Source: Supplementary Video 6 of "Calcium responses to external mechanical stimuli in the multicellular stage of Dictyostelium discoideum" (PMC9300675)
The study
The authors film cytosolic calcium with genetically encoded sensors in the social amoeba Dictyostelium. Starved cells gather into mounds, which later become migrating multicellular slugs. Calcium is followed across these stages, and slugs are also tested with mechanical stimuli.

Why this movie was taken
It is part of the basic description of calcium at successive developmental stages, here the late (tight) mound, without applied stimulation. Cells, apparently wild type (AX2), express the calcium sensor GCaMP6s (green, brighter when calcium rises). Single panel, epifluorescence, one image every 20 s; the printed clock (read as min:s) runs from 00:00 to 19:40. Scale bar 500 µm. In epifluorescence, brightness can also vary with tissue thickness. The file number and interval fit Movie 6, but Movie 5 (early mound) has the same interval and scale bar, so the exact mound stage is not fully certain from the frames.

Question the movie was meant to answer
How does the calcium signal behave over time and across the cell mass at this stage?

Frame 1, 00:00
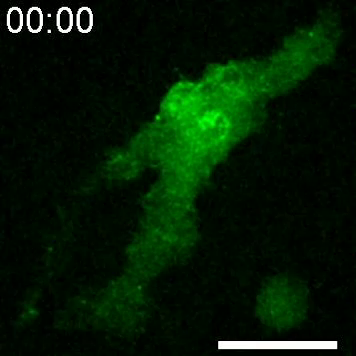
Starving Dictyostelium cells are building a multicellular body here, and GCaMP6s in their cytosol reports how much free calcium they hold. From other work, starved cells relay pulses of cAMP: each cell senses cAMP through surface receptors, crawls toward its source and releases more, so cells join head to tail into streams that feed a mound. The same receptors trigger calcium rises, through entry across the plasma membrane and release from internal stores, so cAMP waves can carry calcium waves with them, typically every few minutes. The movie asks whether unstimulated cells at this stage still signal in such coordinated waves, or fire singly or not at all.

At the start, the cells form a large, irregular aggregate with broad arms that look like streams converging on a central mass, beside a separate, compact round mound about 200 µm wide. The branching suggests that the larger group has not finished rounding up, so it looks less mature than a tight mound. GCaMP6s is brightest in the centre, including a ring roughly 100 µm across and a lobe at the edge. These may be cells with raised calcium, perhaps circling a local organizing centre, but deeper piles of cells would also look brighter. One frame cannot separate these; changes over successive frames can.

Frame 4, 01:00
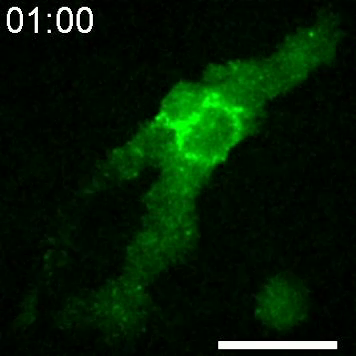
The cells are relaying a calcium wave outward from a local pacemaker in the central mass. The GCaMP6s ring widens from roughly 120 to 270 µm in one minute, so its front advances about 75 µm/min on average, fastest early on. That outruns crawling Dictyostelium cells (typically around 10 µm/min) while the aggregate's outline barely changes, so successive cells are probably switching on in turn, and neither cells circling a centre nor tissue depth explains the ring, as I had considered earlier. Cells inside dim once the front has passed, so each rise is brief.

The lobe at the edge lights up around its rim as a second, smaller wave and meets the first. Their shared border stays bright while the lobe dims and no front crosses into either interior, as expected if recently fired cells are refractory. The likely driver is cAMP relay, which this sensor does not show. The streams and the separate mound show no comparable front yet.

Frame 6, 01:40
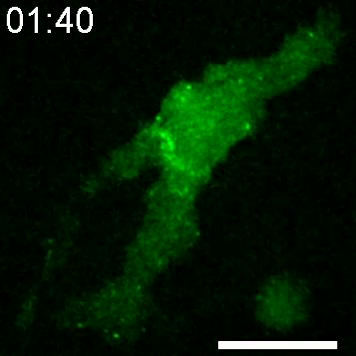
The calcium wave is dying out over most of the central mass and carrying on only where the mass joins the streams. Where the two waves met, cells dim within 20 to 40 seconds and no front emerges on the far side, which strengthens the case for annihilation between refractory cells. Toward the opposite flank the front weakens and fragments, leaving one bright spot that may be a single cell.

Toward the stream junction, the surviving arc advances about 50 µm in 40 seconds, close to the earlier 75 µm/min, so relay there has not slowed. A fainter band appears at the base of the lower stream. These cells had not fired in the frames so far, so they are probably still excitable.

Behind the front, the mass settles to an even, intermediate GCaMP6s signal, slightly brighter than the ring's interior was. This could be a weak calcium recovery or blurred thickness; no new ring has formed. The separate mound remains without a front.

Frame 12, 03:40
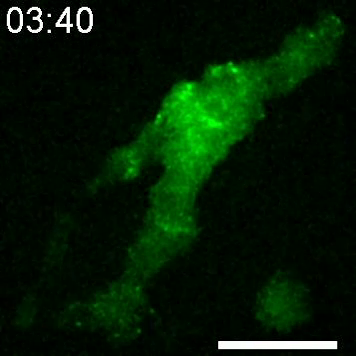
The surviving calcium wave splits at the junction and runs out along both streams, while the central mass starts a second round of signalling. In the lower stream the GCaMP6s band travels about 150 µm in two minutes, and in the side stream about as far or somewhat farther. That is about 75-95 µm/min, close to the first ring's pace, so relay persists after the mass behind has dimmed. Cells behind each front dim again. If cAMP drives this, outward waves would cue stream cells to crawl inward, though no inward flow can be resolved here.

From about 02:20 the centre brightens again, and by 03:40 it carries a short streak, with raised signal in the edge lobe. The outline barely changes, so these cells are probably raising calcium again after recovering; thickness cannot explain the brightening. An arc also appears on the shoulder beside the upper stream around 02:40. By 03:40 the arc and the streak lie on opposite sides of a dimmer core, so they may be two sides of one broken ring that started between shoulder and centre. The separate mound still shows no front.

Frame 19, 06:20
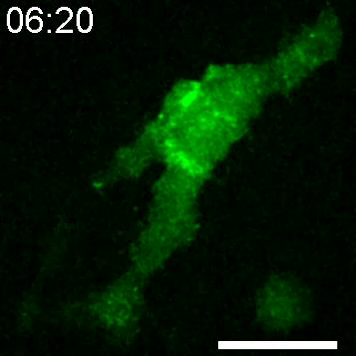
A second calcium wave spreads from the central mass in both directions, so cells that fired minutes earlier have recovered excitability. By 04:00 a bright GCaMP6s crescent faces the junction and a fainter arc faces the upper stream, as expected for opposite sides of one outward wave. The crescent advances roughly 70-95 µm/min. Its ends curl back, and by 05:20 they form a nearly closed ring about 250-280 µm across around dim, recently fired cells. The ring is brightest toward the junction and breaks on the upper-stream side by 05:40. The curled ends could belong to a spiral, but no full rotation is visible.

The other side relays along the upper stream as a line of bright cells at about 90 µm/min. The first wave crossed the junction around 01:40, so the interval is roughly 5 minutes, within the range known for cAMP signalling in aggregating cells.

By 06:20 the front has split into a segment at the edge lobe and another at the lower stream's base, perhaps because cells between them recovered less. The first wave fades along the lower stream after 05:40, while the side stream's tip now lights up. The separate mound still shows no front.

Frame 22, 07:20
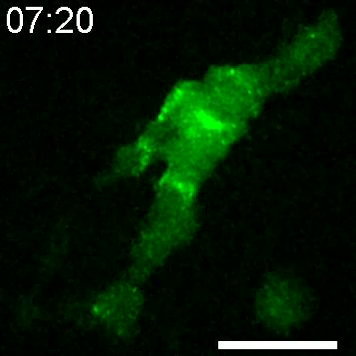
The central mass is starting a third round of signalling while its second calcium wave leaves along the streams. GCaMP6s brightens in a central patch by 06:40, next to a faint fragment still visible at 06:20, and lengthens into a bar roughly 140 µm long by 07:20. The bar drifts only about 25-35 µm in those 40 seconds, slower than the travelling fronts, so it probably lies close to where the round begins. By 07:20 a faint arc on the shoulder has separated from it toward the upper stream, so this round may also spread both ways. A streak appeared in the same general area between 03:00 and 03:40, suggesting a region that repeats about every 4 minutes; a pacemaker or the end of a broken wave could both look like this.

The second wave divides at the junction, as the first did. Its front moves about 80-100 µm/min into the lower stream and the base of the side stream, so relay speed is holding. The edge-lobe segment reaches the outer margin and thins along it, probably because no excitable cells lie beyond. The side stream's tip dims by 07:00, ending the first wave there.

In the lower stream's terminal clump, scattered spots shift outward, perhaps a weak remnant of the first wave. The separate mound shows no front.

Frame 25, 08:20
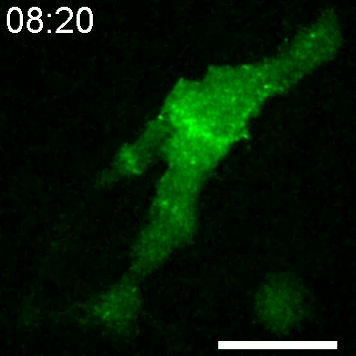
The third calcium wave spreads both ways from its starting zone. The GCaMP6s bar moves toward the stream junction at about 50-65 µm/min and lengthens from roughly 140 to 350 µm by 08:20, nearly spanning the mass, as neighbouring cells probably join the relay. It is slower than the second wave, perhaps because cells ahead are still partly refractory. On the other side, a fainter arc crosses the shoulder by 07:40, joins the bar along the flank at 08:00 and enters the upper stream's base as a line of spots at 08:20, advancing about 80-90 µm/min. Bar and arc together form one wide front around recently fired cells, as in the second round. The junction side is simply the brighter one, and no rotation is seen.

The second wave ends at the edge-lobe margin but continues at about 75 µm/min in the side stream. In the lower stream it breaks into scattered bright spots, so fewer cells probably respond together there. The separate mound stays without a front.

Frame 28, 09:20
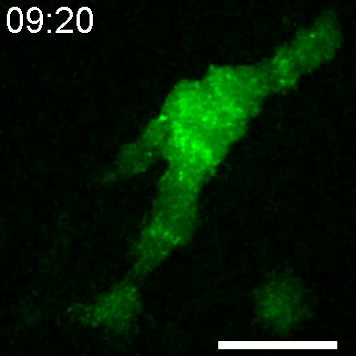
The third calcium wave is now relaying toward the lower stream while cells behind it begin raising calcium again. Its front advances about 60-75 µm in this minute, so the relay keeps most of the pace of earlier waves, but the part nearest the edge lobe fades and leaves a shorter, patchier segment. Those cells may still be partly refractory. The side stream's base also brightens modestly, perhaps as the wave enters it.

The other side of this wave gathers into a clear band in the upper stream, about 100 µm farther out than a minute earlier. The second wave becomes a clearer band in the lower stream, so its earlier breakup was not failure, while the side stream's tip dims.

Behind the front, a diffuse patch appears in the central mass by 09:00, between shoulder and centre, and broadens by 09:20. If it is a fourth round, it starts only about 2.5 minutes after the third, which weakens the regular 4-minute rhythm I suggested. A rotating wave remains possible, though I see no rotation. The separate mound shows no front.

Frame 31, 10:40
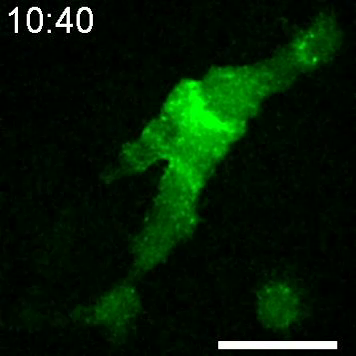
The central mass is firing a fourth calcium round, and the separate mound fires a wave of its own. In the separate mound GCaMP6s rises at the centre at 09:40, spreads into a broken ring by 10:00 and reaches the rim by 10:40 while the centre recovers. The front covers roughly 60 µm/min, so these unconnected cells also relay calcium outward from an internal starting point.

In the main aggregate, the diffuse patch seen at 09:20 sharpens into a weak front between shoulder and flank by 10:00, and by 10:40 a bright bar about 250 µm long spans the mass toward the edge lobe. Comparable bars at 07:20 and 10:40 are 3 min 20 s apart, so the interval is probably longer than the 2.5 minutes I inferred from the patch. The front already creeps toward the junction at about 60 µm/min. Its sharp edge faces the upper stream, where cells fired recently and may be refractory.

The third wave enters the lower stream weaker and broader, and probably the side stream too. Its other side reaches the upper stream's terminal clump as an arc of spots. The second wave fades in the lower stream.

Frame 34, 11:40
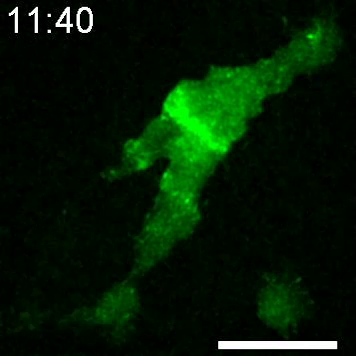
The fourth calcium round is now a strong travelling wave heading toward the stream junction. The GCaMP6s bar shifts about 75-80 µm in this minute and straightens into a narrow front about 300 µm long, spanning the mass from the edge lobe to the opposite flank, while cells behind it dim. The third bar set off the same way about 3 min 20 s earlier. This repeat fits cells recovering enough to fire every 3-4 minutes. Unlike the second and third rounds, no strong front leaves toward the upper stream, perhaps because cells there fired late in the third round and are still refractory.

Ahead of it, the third wave clearly occupies the side stream, where a cluster of bright cells moves outward at roughly 70-95 µm/min. In the lower stream it advances about 85-90 µm as a weak, spotty band, so few cells take part but the relay is not slowed. The other side of the third wave dwindles to a few bright spots in the upper clump.

In the separate mound the ring dies at the rim, where no cells remain to relay it, and the mound returns to an even signal.

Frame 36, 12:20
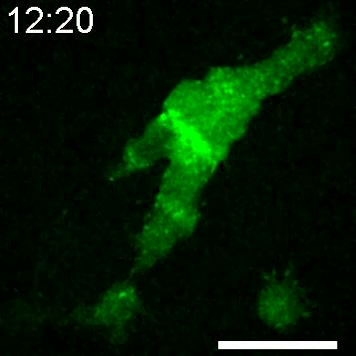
The fourth calcium wave has reached the stream junction, where its GCaMP6s front advances about 55-60 µm in 40 seconds (roughly 85 µm/min). The edge lobe dims and the front shortens to about 230 µm, probably because its ends run out of excitable cells at the margins. The side stream's base is still dark ahead of it, apart from bright cells at the notch.

In the lower stream, the third wave moves about 65 µm as a patchy band with dimmer cells behind it. The two fronts lie about 270 µm apart, consistent with a 3-4 minute interval at this relay speed. The third wave fades at the side stream's outer end.

Behind the fourth front, scattered cells near the shoulder brighten from about 11:40, beginning a possible fifth round, though without a sharp front. In the lower terminal clump, cells nearest the thin neck light up. They lie too far ahead to be the third wave; the second wave, which neared the neck around 10:40, may have crossed it. The separate mound shows no front.

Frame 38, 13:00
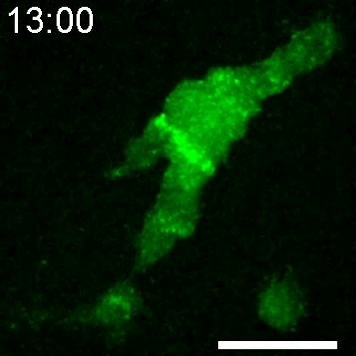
The fourth calcium wave is crossing the junction as one joined front, about to divide into two streams. Its GCaMP6s band advances about 45-50 µm in 40 seconds (roughly 70 µm/min). The front narrows but lengthens to about 280 µm as it joins the bright cells at the notch, so the shortening noted at 12:20 was temporary.

The third wave moves on in the lower stream as a thin, spotty line. In the side stream it reaches the narrow tip, so it had not ended there at 12:20. In the lower terminal clump, the bright cells form a band across the clump that moves away from the neck at roughly 60 µm/min. That fits a relayed wave arriving through the neck, probably the second, better than isolated firing.

By 12:40 a cell group lights up at the upper stream's base and then moves outward. It continues from the shoulder cells that brightened shortly before, so it is probably one side of a fifth round; toward the junction the mass still shows only a faint, uneven rise. The separate mound shows no front.

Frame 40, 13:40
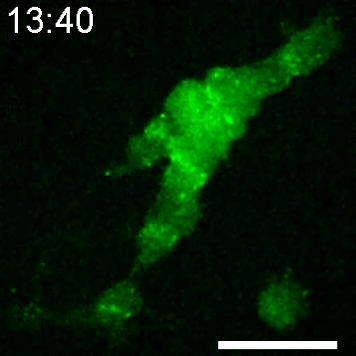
The fourth calcium wave divides at the junction and relays separately into the side and lower streams, as earlier waves did. By 13:20 a dim gap separates the two GCaMP6s segments, and each then advances about 40-55 µm over the 40 seconds (60-80 µm/min). The lower segment dims and loosens into spots, so its cells probably fire less synchronously.

Behind it, the central mass brightens diffusely, with a streak near the shoulder and a bright flank spot. Three minutes after the fourth bar at 10:40, these are probably the ends of a weak fifth front on its junction side, though it is not yet a sharp line.

The third wave strengthens into a broader band as it moves down the lower stream, so its thinning was not failure. The upper-stream wave moves outward at least as fast as the other fronts, leaving a dim neck behind.

In the lower clump, the band of bright cells has reached the side away from the neck, completing its passage across the clump. The separate mound shows no front.

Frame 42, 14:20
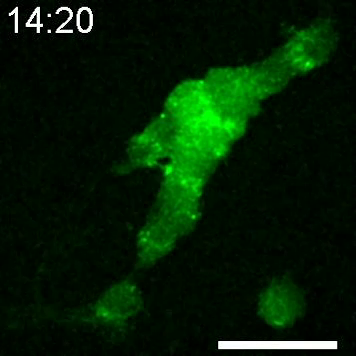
The central mass is starting its fifth calcium round. The diffuse GCaMP6s rise sharpens by 14:00 into an edge facing the upper stream, and by 14:20 into a thick diagonal bar about 250 µm long, from the edge lobe's side to the opposite flank. The fourth bar looked similar 3 min 40 s earlier, so cells here keep recovering on a 3-4 minute cycle. Whether this bar will also set off toward the junction is not yet visible.

The fourth wave's two segments keep relaying outward, at roughly 60-90 µm/min. The side-stream part reaches its outer half, while the lower part shrinks to a spotty cluster. Farther down, the third wave dims near the narrow neck, probably because few cells remain to relay it. The upper-stream wave curves into its terminal clump.

Cells now bridge the notch between side and lower streams, enclosing a small gap; this may be early coalescence. The separate mound gains a faint rim arc, too brief to call a wave.

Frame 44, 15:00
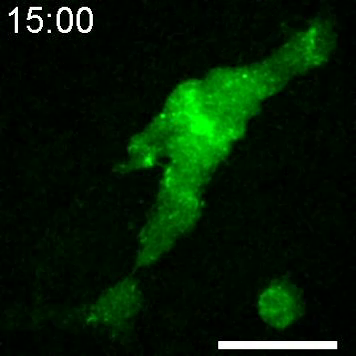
The fifth calcium round has begun to travel, and like the third and fourth its brighter side heads toward the stream junction. The GCaMP6s bar shifts about 50-70 µm across its own length in 40 seconds, at least 70 µm/min, and cells on its upper-stream side dim to a clean edge. Its flank end fades, leaving a bright core joined to the edge lobe, perhaps because flank cells fired earlier and are refractory. The leading side is still diffuse.

The fourth wave moves on in the lower stream at about 70-80 µm/min, now as a weak band, with a second strand of cells along the notch-side margin. In the side stream it shrinks to one bright cluster. The third wave fades at the lower neck, with no front yet seen beyond its thin thread of cells. The upper-stream wave sharpens into a line crossing its terminal clump.

The separate mound is firing its second wave, about 5 minutes after its first: a weak arc at 14:40 becomes a broad, bright ring at 15:00, with raised signal across most of the mound. Its cells therefore keep a slower rhythm of their own, without contact with the main aggregate.

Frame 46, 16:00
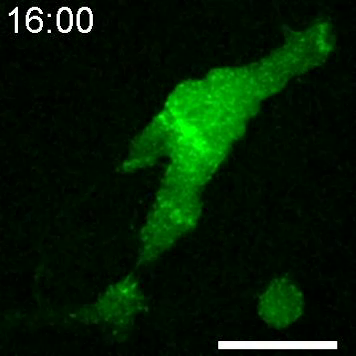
The fifth calcium wave is now a travelling front, with the GCaMP6s band moving about 60-65 µm toward the stream junction in this minute. It stretches to roughly 260 µm and reaches the base of the side stream, where paired bright streaks appear. The edge lobe and the rest of the mass behind it dim, so those cells have probably fired and turned refractory.

Ahead, the fourth wave moves about 75-95 µm as a spotty band in the lower stream and survives as a thin strand at the side stream's outer end. The upper-stream wave reaches the outer margin of its clump.

Cells in the lower clump brighten on the neck side, about where a relayed third wave should arrive. It may therefore have crossed the neck, as the second wave appeared to do.

The separate mound's ring spreads outward: at 15:20 its rim is brightest, and by 16:00 the centre has dimmed and only one side of the rim stays raised. The wave thus leaves from the inside and runs out last on that side, where it stops for lack of further cells.

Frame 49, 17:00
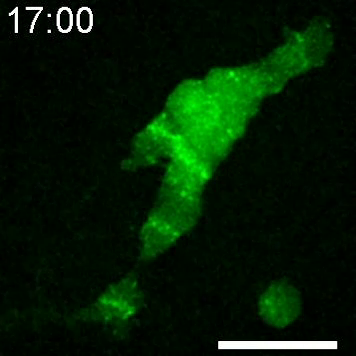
The fifth calcium wave is crossing the stream junction as one connected front, while the central mass probably builds toward a sixth round. The GCaMP6s band advances about 60-80 µm in this minute and stretches to roughly 310 µm, linking the side stream's base to the far margin of the lower stream. The fourth wave did the same before dividing, so successive waves reuse this path. Behind the front, the centre dims and then brightens diffusely from 16:40, much as it did before the fifth bar, but without a sharp edge yet.

The fourth wave tightens into a line as it moves about 85 µm down the lower stream, while the side stream's tip dims. In the lower clump, cells near the neck hand on to a diagonal band about 65-75 µm farther out. This relay-like pace strengthens the case that the third wave crossed the thin neck.

A weak new line enters the upper clump as its outer margin dims, suggesting that this stream also receives repeated waves. The separate mound shows no front.

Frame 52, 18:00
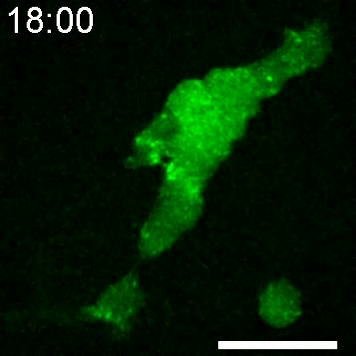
The fifth calcium wave divides at the junction, and its two parts relay on separately around the small enclosed gap at the notch. The GCaMP6s band splits here after 17:20. By 18:00 one segment occupies the side stream and the other the base of the lower stream, each about 65-90 µm farther on. Cells at the side stream's base dim behind it, so they have probably fired and turned refractory.

The central mass brightens broadly rather than sharpening into a bar. The fifth bar was clear 3 min 40 s before this frame, so the sixth round is either slower to organize or involves more cells rising together. Its only crisp border faces the recently fired side-stream base.

In the lower stream, the fourth wave keeps its pace, about 75 µm in this minute, but fades as it nears the neck, while the third reaches the lower clump's outer corner. The upper clump's line breaks into spots as a few cells brighten at that stream's base, perhaps beginning another weak wave. The separate mound shows only isolated bright rim cells, no front.

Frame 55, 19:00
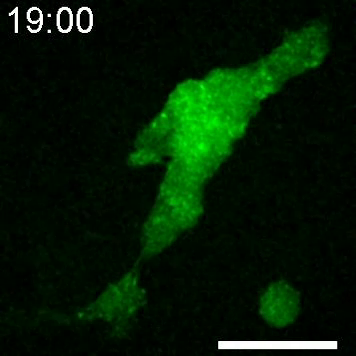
The central mass is carrying a sixth calcium round, but as a broad, uneven rise instead of a sharp bar. GCaMP6s signal falls near the shoulder while brighter patches persist closer to the junction, so activity probably shifts the same way as earlier waves. Nearly five minutes after the fifth bar, no crisp front has formed, suggesting that cells here now fire less synchronously. Steady depth of tissue may add to the central brightness.

The fifth wave travels roughly 70-100 µm down the lower stream, loosening into a wide, patchy band. In the side stream it shrinks to the tip as cells behind it dim. The bridge under the notch fades with its passage and the gap now looks open, so the coalescence I suggested at 14:20 is doubtful.

In the lower clump, bright cells reach the trailing thread while neck-side cells begin to brighten again, perhaps as the fourth wave crosses. At the upper stream's base, a streak lights up along one margin at 18:20 and only its outer end is still bright at 18:40. That is too quick and narrow for the usual relay, so a weak new wave there is possible but not certain. The separate mound shows no front.

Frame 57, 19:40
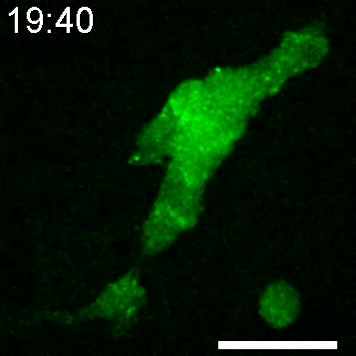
The sixth calcium round has organized into a weak wave after all: GCaMP6s-bright cells extend out of the central mass into the base of the lower stream. A faint edge appears there by 19:20 and becomes a wedge about 30-40 µm farther on by 19:40, close to the usual relay speed. My 19:00 suggestion of lost synchrony was therefore premature. Cells at the edge lobe also form a sharp border against the dimmer side stream, perhaps before relaying into it.

Ahead, the fifth wave tightens into a band, with dim, probably refractory cells between it and the wedge. The gap is only about 130-170 µm, versus 270 µm between fronts at 12:20, so this round follows more closely. The side stream's tip shrinks to one persistent bright spot. In the lower clump, neck-side cells brighten and spread outward, about when the fourth wave should arrive through the neck.

Over nearly 20 minutes, then, the connected aggregate relays repeated waves, mostly 3-4 minutes apart, from mass to streams. The separate mound fired two outward ring waves about 5 minutes apart, and shows none now. Neither the pacing mechanism nor cAMP is visible here.

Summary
Starved Dictyostelium cells in this aggregate pass calcium rises from neighbour to neighbour as waves, much faster than the cells could crawl. From other work, relayed cAMP is the probable driver; GCaMP6s does not show it. At 00:00 a ring of raised calcium sits in the central mass. By 01:00 it expands at about 75 µm/min, meets a wave from the edge lobe, and both die where they meet, as expected if recently fired cells are refractory. The surviving front runs into the side and lower streams by 03:40. A second wave spreads both ways from the mass, as a nearly closed ring at 05:20. Bars of firing cells then launch further waves toward the stream junction from about 07:20, 10:40 and 14:20, and these divide there. The second, third and fifth rounds also send a weaker front along the upper stream. The sixth, at 18:00-19:40, starts diffusely and forms a less distinct front. Cells dim after each passage and later fire again. The separate mound fires ring waves of its own, from centre to rim, at 09:40-10:40 and 14:40-16:00. Meanwhile the aggregate tightens: the side stream shortens, and the lower stream's neck thins to a thread.

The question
Calcium signals here as repeated travelling waves that move from the central mass into the streams at roughly 60-100 µm/min. The first interval at the junction is about 5 minutes and later ones are mostly 3-4. The movie answers this clearly for the connected aggregate: the ring at 00:00-01:00, the bar and outgoing fronts at 07:20, and the front at 12:20 with the previous wave ahead of it. It also answers it, more coarsely, for a compact mound, because the separate mound shows two outward waves about 5 minutes apart. The large aggregate is still branched, though with fewer, thicker arms than the paper's early-mound movie. The pacing mechanism stays unresolved: a pacemaker, or a broken or rotating wave, could both fit.

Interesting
First, most rounds start between the shoulder and the centre and spread both ways, yet the side facing the junction is much brighter. The fourth sends no strong front into the upper stream. This could reflect a curled or broken wave, or refractory cells on the upper-stream side. The bias is fairly certain, its cause is not. cAMP waves rotate in loose mounds (PMC6345914), so faster imaging with phase maps, alongside a cAMP sensor, could separate these.

Second, calcium waves seem to cross the lower stream's thin neck. Cells beyond it light up from the neck outward at 12:20, 16:00 and 19:20, each time one to two minutes after the second, third and fourth waves faded near the neck. A few cells, or diffusing signal, may carry the wave across. I am moderately sure. Cutting the neck by laser should abolish the timed response.

Third, the separate mound keeps a slower rhythm than the aggregate beside it. Reported cAMP periods are about 2.5 minutes in loose mounds and 4.7 minutes in tight ones (PMC6345914), so the difference may reflect its more compact state. It also shrinks from about 210 to 185 µm in mean diameter. One interval is weak evidence, and whether the waves drive compaction is speculation. Longer filming of many isolated mounds would test the period. Mounds of cells lacking iplA, which aggregate although a cAMP-induced calcium rise was not detected in them (PMC555532), would test the role in compaction.

